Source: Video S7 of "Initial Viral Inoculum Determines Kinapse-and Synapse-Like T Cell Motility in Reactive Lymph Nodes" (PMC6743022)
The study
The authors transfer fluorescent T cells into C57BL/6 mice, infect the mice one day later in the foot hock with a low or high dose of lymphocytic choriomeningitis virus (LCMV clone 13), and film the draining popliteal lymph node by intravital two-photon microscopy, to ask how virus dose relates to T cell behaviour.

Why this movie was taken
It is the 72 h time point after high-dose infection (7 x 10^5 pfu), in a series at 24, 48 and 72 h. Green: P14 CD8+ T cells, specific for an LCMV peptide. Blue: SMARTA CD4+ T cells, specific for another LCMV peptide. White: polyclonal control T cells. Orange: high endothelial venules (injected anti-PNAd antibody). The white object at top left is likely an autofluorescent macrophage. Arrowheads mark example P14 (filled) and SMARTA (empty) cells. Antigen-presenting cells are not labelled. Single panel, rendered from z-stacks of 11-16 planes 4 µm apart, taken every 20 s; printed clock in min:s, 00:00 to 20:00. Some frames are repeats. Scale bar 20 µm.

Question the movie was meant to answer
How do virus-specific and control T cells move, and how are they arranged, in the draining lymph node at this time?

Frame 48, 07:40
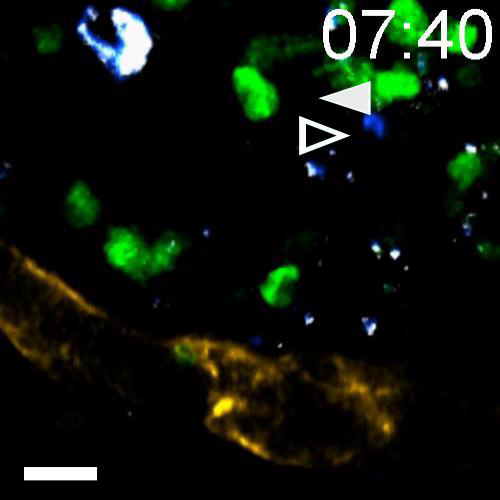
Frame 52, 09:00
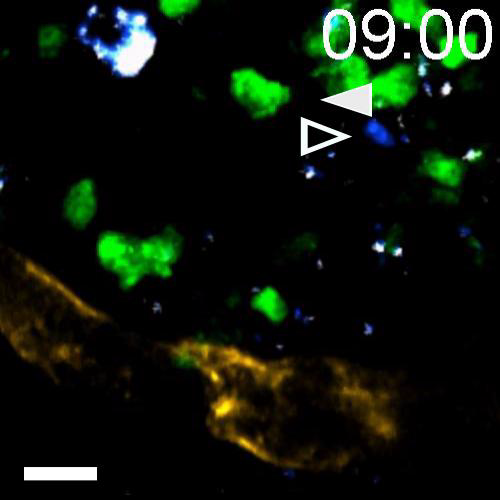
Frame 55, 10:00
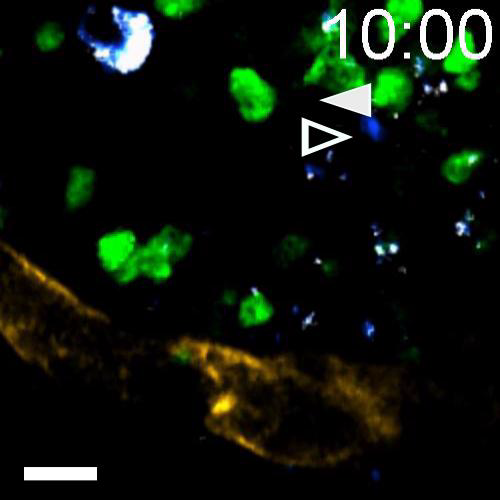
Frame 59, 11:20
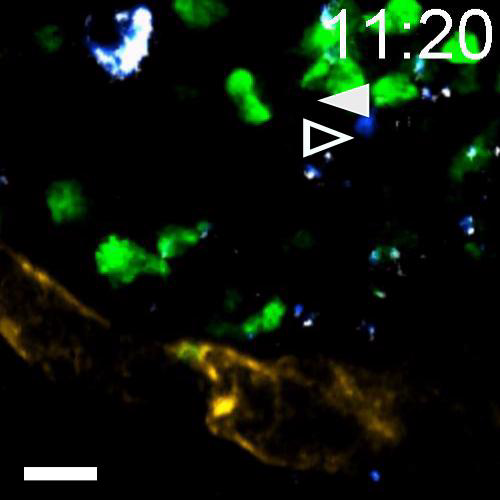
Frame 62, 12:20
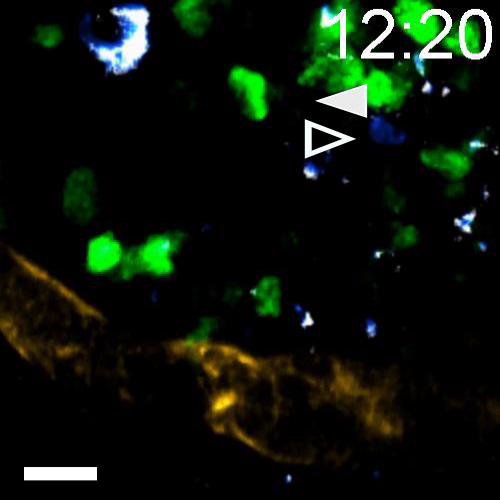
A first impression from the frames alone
Separate P14 visits converge on the same venule corner, a possible crossing or docking hotspot. Seen: a faint P14 cell appears at this corner from about 05:20, extends to the vessel side at 06:40, stays as a rounded body overlapping PNAd to about 12:00, and lies mostly on the tissue side at 12:20. Minutes later another P14 cell sprints to nearly the same spot. It docks from 17:40, and at 19:00–20:00 it merges with dim P14 signal there and overlaps PNAd. The notes describe these events separately and do not point out that they share a place. Established: lymphocytes cross high endothelial venules at preferred sites. Inference: the wall or its stromal sheath may have a gap, chemokine source or dendritic cell here. The second visitor comes from the tissue side, so the same site could serve cells moving in either direction.

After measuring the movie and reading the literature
Two T cells visit one vessel corner
In one infected mouse lymph node, a virus-specific killer T cell seems to pass from a blood vessel into the tissue and another settles on the tissue side of the same corner minutes later, but two visits in one film cannot show that the corner is a special gateway.

T cells enter lymph nodes by crossing the walls of high endothelial venules. The first reader saw two separate P14 visits at one venule corner and proposed a crossing or docking hotspot. Four needed tests cannot be run: depth, lumen position, dendritic cells or sheath, and clustering over many cells. A fifth, conservation of brightness for a single crossing cell, was run and did not support it cleanly.

Both visits are real: 2 visits in 1 film. In the first, P14 signal reaches 10 µm to the vessel side at 06:40, rests on the wall for about five minutes, and by 12:20 is mostly in tissue (wall area 400 to 138 px, tissue 62 to 358 px from 11:20). The centroid moves the same way. This fits one cell entering the node at a published pace. Against it, a dim P14 signal waiting in the tissue fades at 11:40 just as the wall-side signal appears there, and the corner does not dim until 12:20. Tissue signal was also present at 08:40-09:20, the total drops sharply at 12:40, and weak vessel-side signal lingers. Two cells exchanging places in projection remains possible. I put crossing at about 50%.

The second cell comes from tissue and spreads on the wall at 19:00-20:00. It never shows on the vessel side. It docks; exit is seen in 0 of 2 visits, so two-way traffic is unsupported.

The two contact centres lie within 1 µm on a 109 µm trace, but the second footprint is 22 µm wide. Three random contacts would put two within 5 µm in a quarter of trials and within 10 µm in nearly half. P14 cells also touched the wall elsewhere, and fading orange sharpens the apparent corner. A hotspot is not shown. One of five other films has a similar meeting without crossing (Video 6); Video 4 showed none in sampled frames and three could not test it.

The searched text, Figures 1 and 4 and the supplement do not describe this. The nearest paper, PMC9715433, already shows repeated T-cell crossing at shared venule sites, favouring dendritic-cell-covered spots. What is left is the setting, an infected node at 72 h, and one possible entry followed by one docking. The place is shared; why is untested. A lumen dye, sheath and dendritic-cell labels and longer 3D tracks would decide.

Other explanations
1. Chance sharing of the place by unrelated contacts: about 50%. For: 25-45% simulation, corner chosen after the fact, other wall contacts. Against: centroids within 1 µm, though one footprint is 22 µm wide; a parallel in Video 6.
2. Two P14 cells, one on the wall or vessel side and one in tissue, that meet and exchange places in projection, so nothing crosses: about 30%. For: a check points (a)-(d). Against: at 12:20 the wall and vessel-side signal collapses while tissue signal rises.
3. Cell passes over or under the vessel at another depth: about 20%. For: 11-16 planes 4 µm apart collapsed to one view. Against: it pauses about 5 min at PNAd.
4. A perivascular dendritic cell or sheath opening draws both: about 25% as an added cause. For: sheath-crossing hot spots at DC-covered sites, P14 arrest at this time. Against: no label, not testable.
5. Egress of the second cell: under 5%; no vessel-side signal by 20:00.
6. Bleed-through or drift: under 3% for the main signals, which survive three subtraction strengths and drift correction.

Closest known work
Nearest: PMC9715433 (opened). Intravital imaging of popliteal node HEVs: several T cells successively cross endothelium or stromal sheath at the same site (2.5 T cells per trans-endothelial hot spot in 3 h); sheath crossing favours sites covered by CD11c+ dendritic cells. It cites earlier 'exit ramps'. Same: repeated use of one HEV spot. Differs: many cells, 3D, sheath labelled. Left as new here: only an infected node at 72 h, antigen-specific CD8 cells, and a possible entry followed by tissue-side docking, each n = 1.
PMC6581778 (opened): crossing lasts 4-7 min; cells accumulate in pockets outside the wall. Differs: naive lymphocytes, resting node.
PMC4742564, PMC3746678 (openings only) and PMC11845304 (opening only): homing of activated CD8 cells and altered HEV entry in viral infection; background only.

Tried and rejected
First wall trace followed the wrong line; its values were discarded and redone. A brightness-conservation test for one cell crossing did not support it cleanly: the corner did not dim when the tissue side first brightened, and the total was not conserved. Weak vessel-side signal at 12:40-15:20 as a follower cell: above background patches but no clear body, left open. A third event at 17:20-18:40 (tip signal, then dim tissue-side P14) left open because the bright cell merges with it. Egress rejected. Searches for exit through HEVs gave nothing on point.

